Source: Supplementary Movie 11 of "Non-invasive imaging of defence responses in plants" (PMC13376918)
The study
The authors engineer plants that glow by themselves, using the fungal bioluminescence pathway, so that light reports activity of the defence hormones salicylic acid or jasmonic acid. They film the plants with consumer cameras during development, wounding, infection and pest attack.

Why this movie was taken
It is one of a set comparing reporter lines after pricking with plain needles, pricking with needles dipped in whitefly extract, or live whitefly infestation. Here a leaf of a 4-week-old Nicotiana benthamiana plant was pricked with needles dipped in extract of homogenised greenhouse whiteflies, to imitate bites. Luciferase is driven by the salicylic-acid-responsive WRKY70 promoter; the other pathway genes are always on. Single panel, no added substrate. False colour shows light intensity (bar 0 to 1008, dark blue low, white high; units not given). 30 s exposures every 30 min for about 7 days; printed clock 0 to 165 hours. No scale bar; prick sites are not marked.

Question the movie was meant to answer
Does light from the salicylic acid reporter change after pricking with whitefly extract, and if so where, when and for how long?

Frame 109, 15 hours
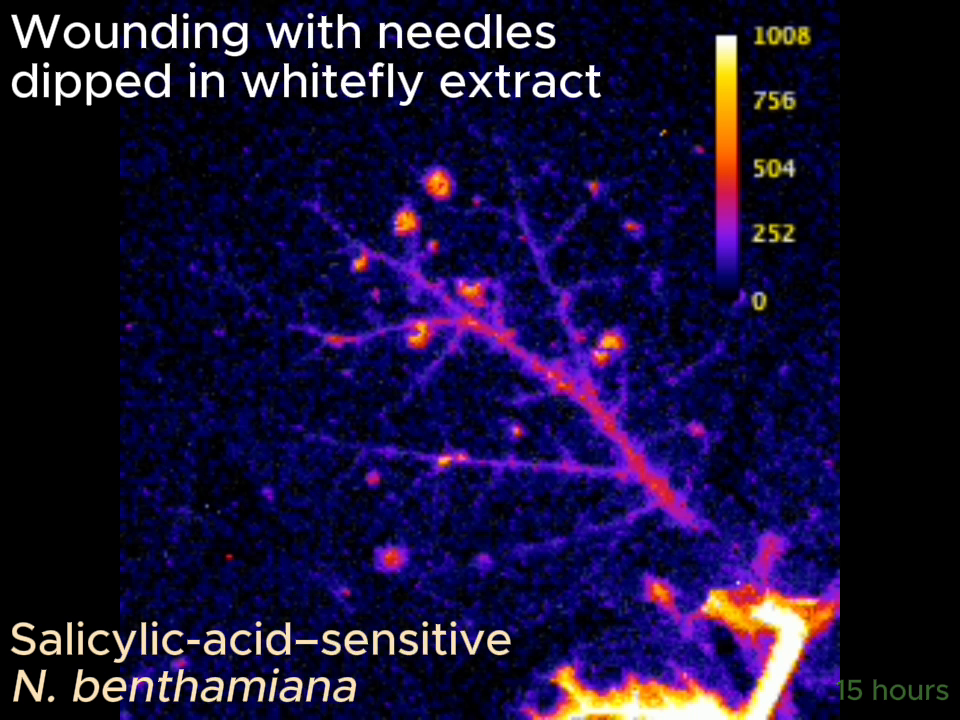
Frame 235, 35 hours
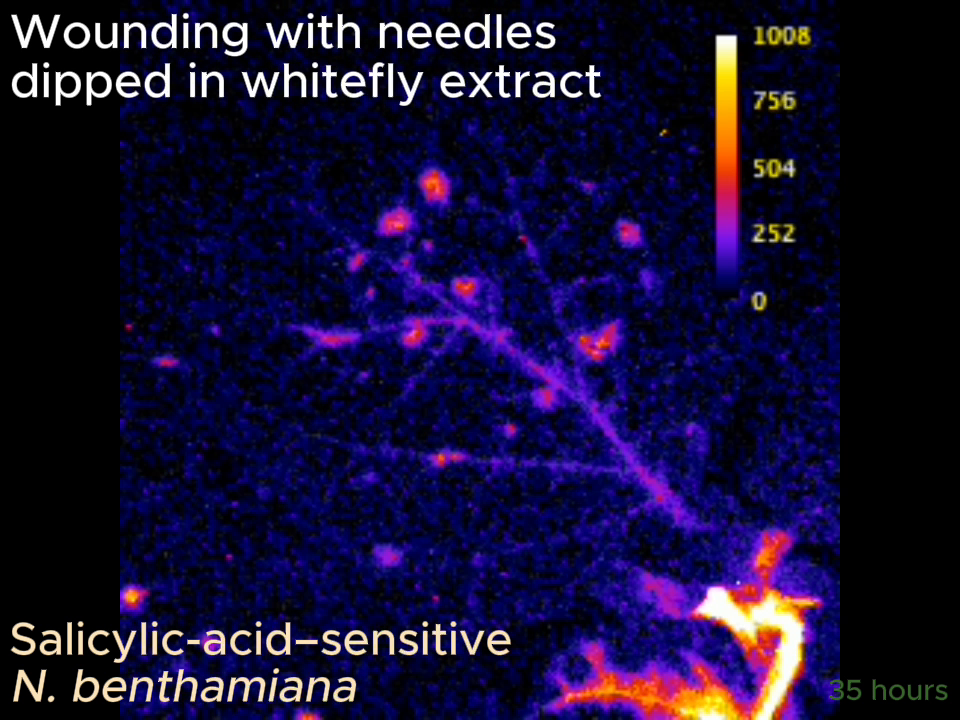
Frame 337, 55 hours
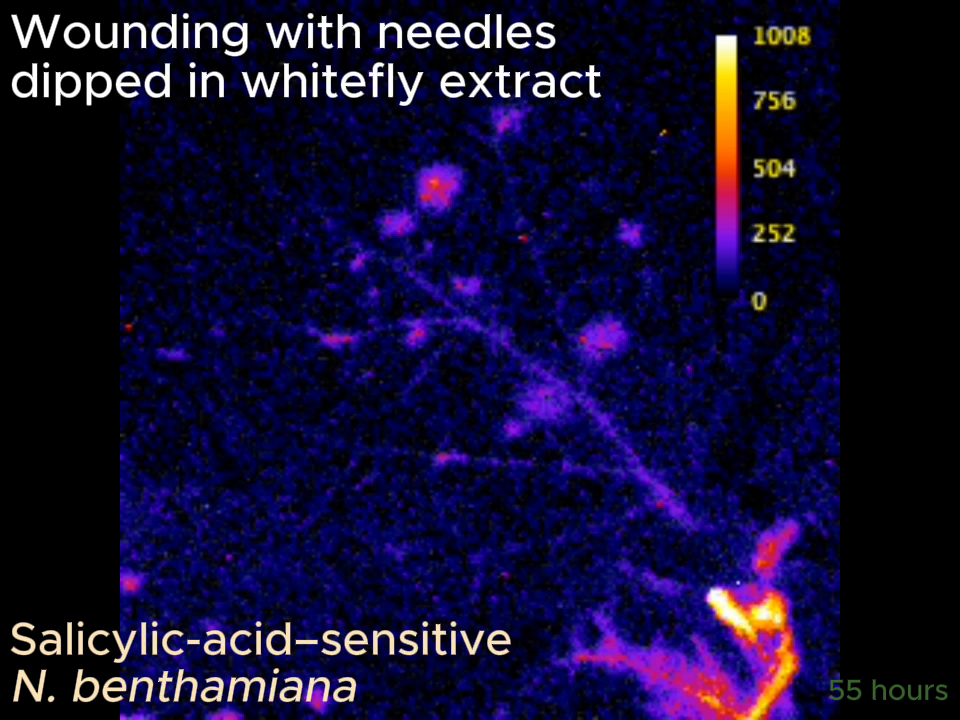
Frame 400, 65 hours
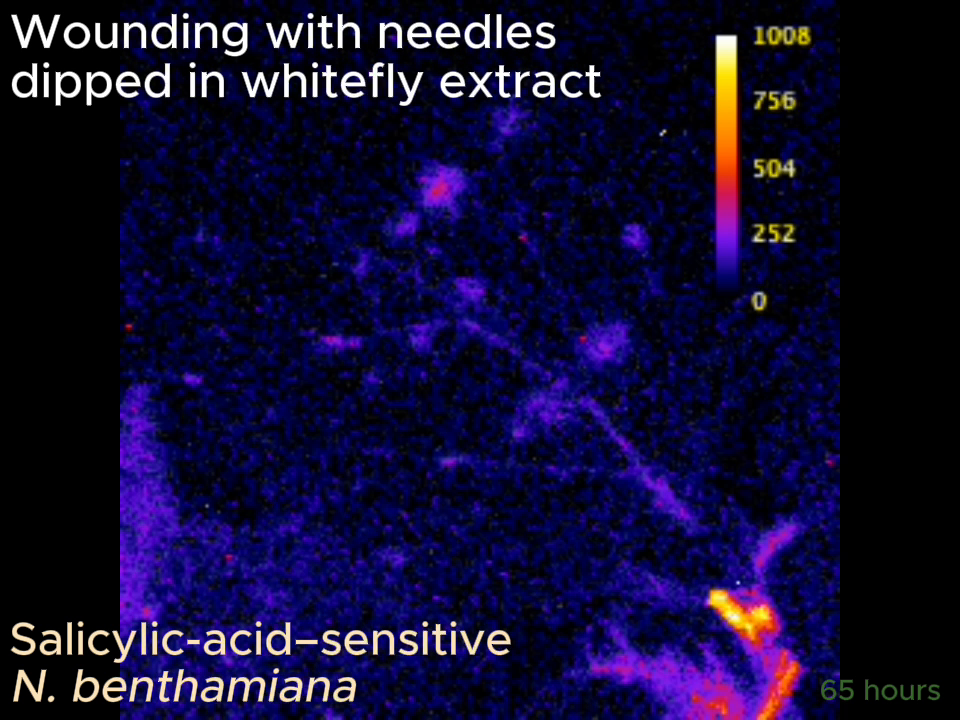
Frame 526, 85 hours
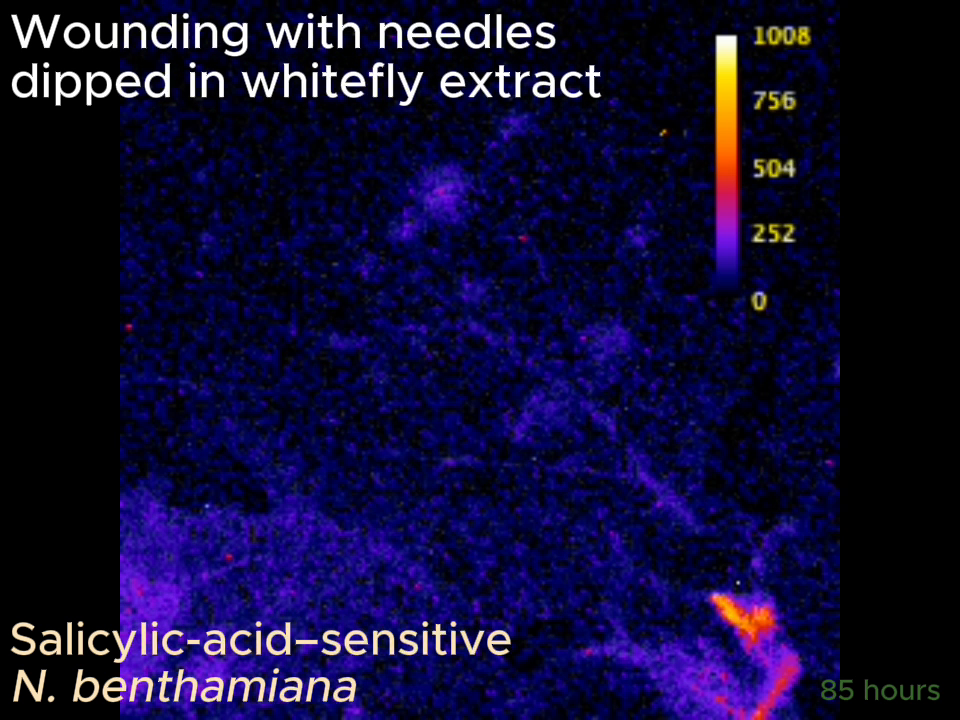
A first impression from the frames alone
A late focus lights up more than a day after pricking, then quickly spreads into a broad, dim patch. Seen: only a faint spot is present at frames 230-235. It is a compact bright focus at frame 259 and a patch roughly twice as wide but dimmer by frame 288, while most early foci are fading. Background: one pricking session should start all punctures together, and WRKY70 responds to salicylic acid. Inference: this looks like a second kind of event, a short ignition followed by outward recruitment as the first cells shut down. Possible causes are microbes from the extract multiplying, delayed cell death, or a relayed signal. The pair of foci nearer the midrib and the most distal focus also widen around the same time, so a shared trigger or a shift of the blade out of focus must be considered. Thin veins and the narrow lateral-vein focus do not obviously blur, which argues against simple defocus.

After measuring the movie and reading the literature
A late glowing spot widens, then dims
About 37 hours into filming a leaf pricked with whitefly extract, one nearly dark site lit up with a salicylic-acid reporter and its glow widened about 2.3-fold over nine hours before fading; 4 of 11 tracked spots on this single leaf widened clearly, and the cause is unknown.

The cause of this event is untested, and no image here can supply it: pricks are unmarked, and there is no death stain, insect record or microbial count. What follows is about the light.

Beside the midrib of one extract-pricked leaf, a site with no steady earlier focus begins to glow at 36.5-37 h. Its centre is brightest at about 42-43 h. Its half-maximum radius grows from 4.6 to 10.6 pixels between 39 and 48 h, about 2.3-fold, then halts. Light arrives later farther out, with half-rise at 38.5 h in the centre and 47.5 h at fifteen pixels, and the peak moves from 42 to 62 h, so the edge is still brightening while the centre dims. The first reader's observation is confirmed.

Whole-leaf defocus fails as an explanation: four other foci with ring profiles, and two veins, do not widen over the same hours. A local optical change was not tested.

Of 11 tracked foci, 4 widened clearly, 6 did not widen comparably between 36 and 60 h and 1 is ambiguous. Outward timing was measured in two of the four and found in both. Only two foci began after 35 h. Only one, the distal focus, spread after a long steady phase. The split is not clean: one "fixed" focus is wider at 71 h and another creeps wider after 66 h, both when dim.

Other movies weaken the idea of a second kind of event. With live whiteflies, one of three tracked foci starts at 38-40 h, and another widens about 2.7-fold within six hours, though its centre is clipped. On the needle-only leaf, one of three tracked spots starts late and widens from 7.6 to 11 before blending with leaf glow. Buffer-treated plants of this line carry many spots, and this leaf had a bright one at frame 1. The event therefore cannot be assigned to the extract.

The best reading, an inference, is a late local salicylic-acid response in which surrounding tissue joins in turn. A fresh bite, a delayed response at a puncture and a spontaneous lesion remain comparably likely, and signal relay is not separated from diffusion.

The paper shows this leaf at 0, 20 and 80 h and an extract profile at 20 h; I found no account of late widening. The nearest paper opened reports salicylic-acid gene activity spreading to neighbouring cells around powdery mildew. What remains new is continuous timing in one focus.

Decisive tests: marked pricks, filtered extract, insect exclusion, a death stain and a constitutive reporter.

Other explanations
Defocus or drift of the whole blade: below 5%; four foci with ring profiles and two veins stay narrow. Local optical blur: about 10%, untested; light rises strongly while widening starts, which blur alone would not do. Initiator, roughly exclusive: (a) fresh bite or other pest at about 37 h, 35%: for, whiteflies abound in one of their facilities, and live foci start at 38-40 h in one case and widen 2.7-fold in 6 h in another; against, no insect seen. (b) Delayed response at a puncture by microbes or cell death, 30%: for, lag, unfiltered homogenate as far as Methods say; against, nothing imaged, pricks unmarked, most tracked foci lit by about 25 h. (c) Spontaneous focus unrelated to extract, 20%: for, a bright spot at frame 1, many spots on buffer-treated plants, and 1 of 3 tracked needle-only spots late and widening. Other, 15%. Mechanism of spread is a separate question: signal relay against metabolite diffusion. Ring-summed light falls from 83k (45 h) to 54k (51 h) and then holds to 60 h while width holds; that does not discriminate.

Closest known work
Nearest: PMC13172538 (opened, passages): in Arabidopsis, salicylic-acid synthesis reporters switch on at powdery mildew sites and in neighbouring uninfected cells at 21-24 h. Same: local outward spread of salicylic-acid pathway activity. Differs: fungus, cell scale, fixed time points. PMC5818463 (opened, passages): virus lesions in potato expand continuously, faster without salicylic acid; no salicylic-acid reporter in the passages read. PMC12197700 (opened, passages): whiteflies raise salicylic acid, including in N. benthamiana; no spot kinetics in the passages read. PMC3935562: opening seen in search only. Left as new: continuous 30-min timing of one late focus whose peak moves outward, on one extract-pricked leaf. Spatial hormone domains around bacterial sites are recalled, not tested (a check did not return them).

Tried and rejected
Whole-blade defocus or drift: rejected. Saturation: not at this site. Gaussian widths with zero background: replaced by half-maximum radius, which lowers the spread from threefold to about 2.3-fold. Disc signal in a check is raised by the midrib, so half-plane profiles were used. Corrected from the first draft: the statement that no live-whitefly focus spread about threefold was wrong; one reached 2.7-fold in 6 h, although its centre is clipped and clipped pixels were left out of the fit, so that figure is rough. Its 41-47 h widths are tracking errors. Could not be run with calls left: ring timing for C, tip and other movies; a bootstrap of ring delays; a Movie 3 spread measurement.

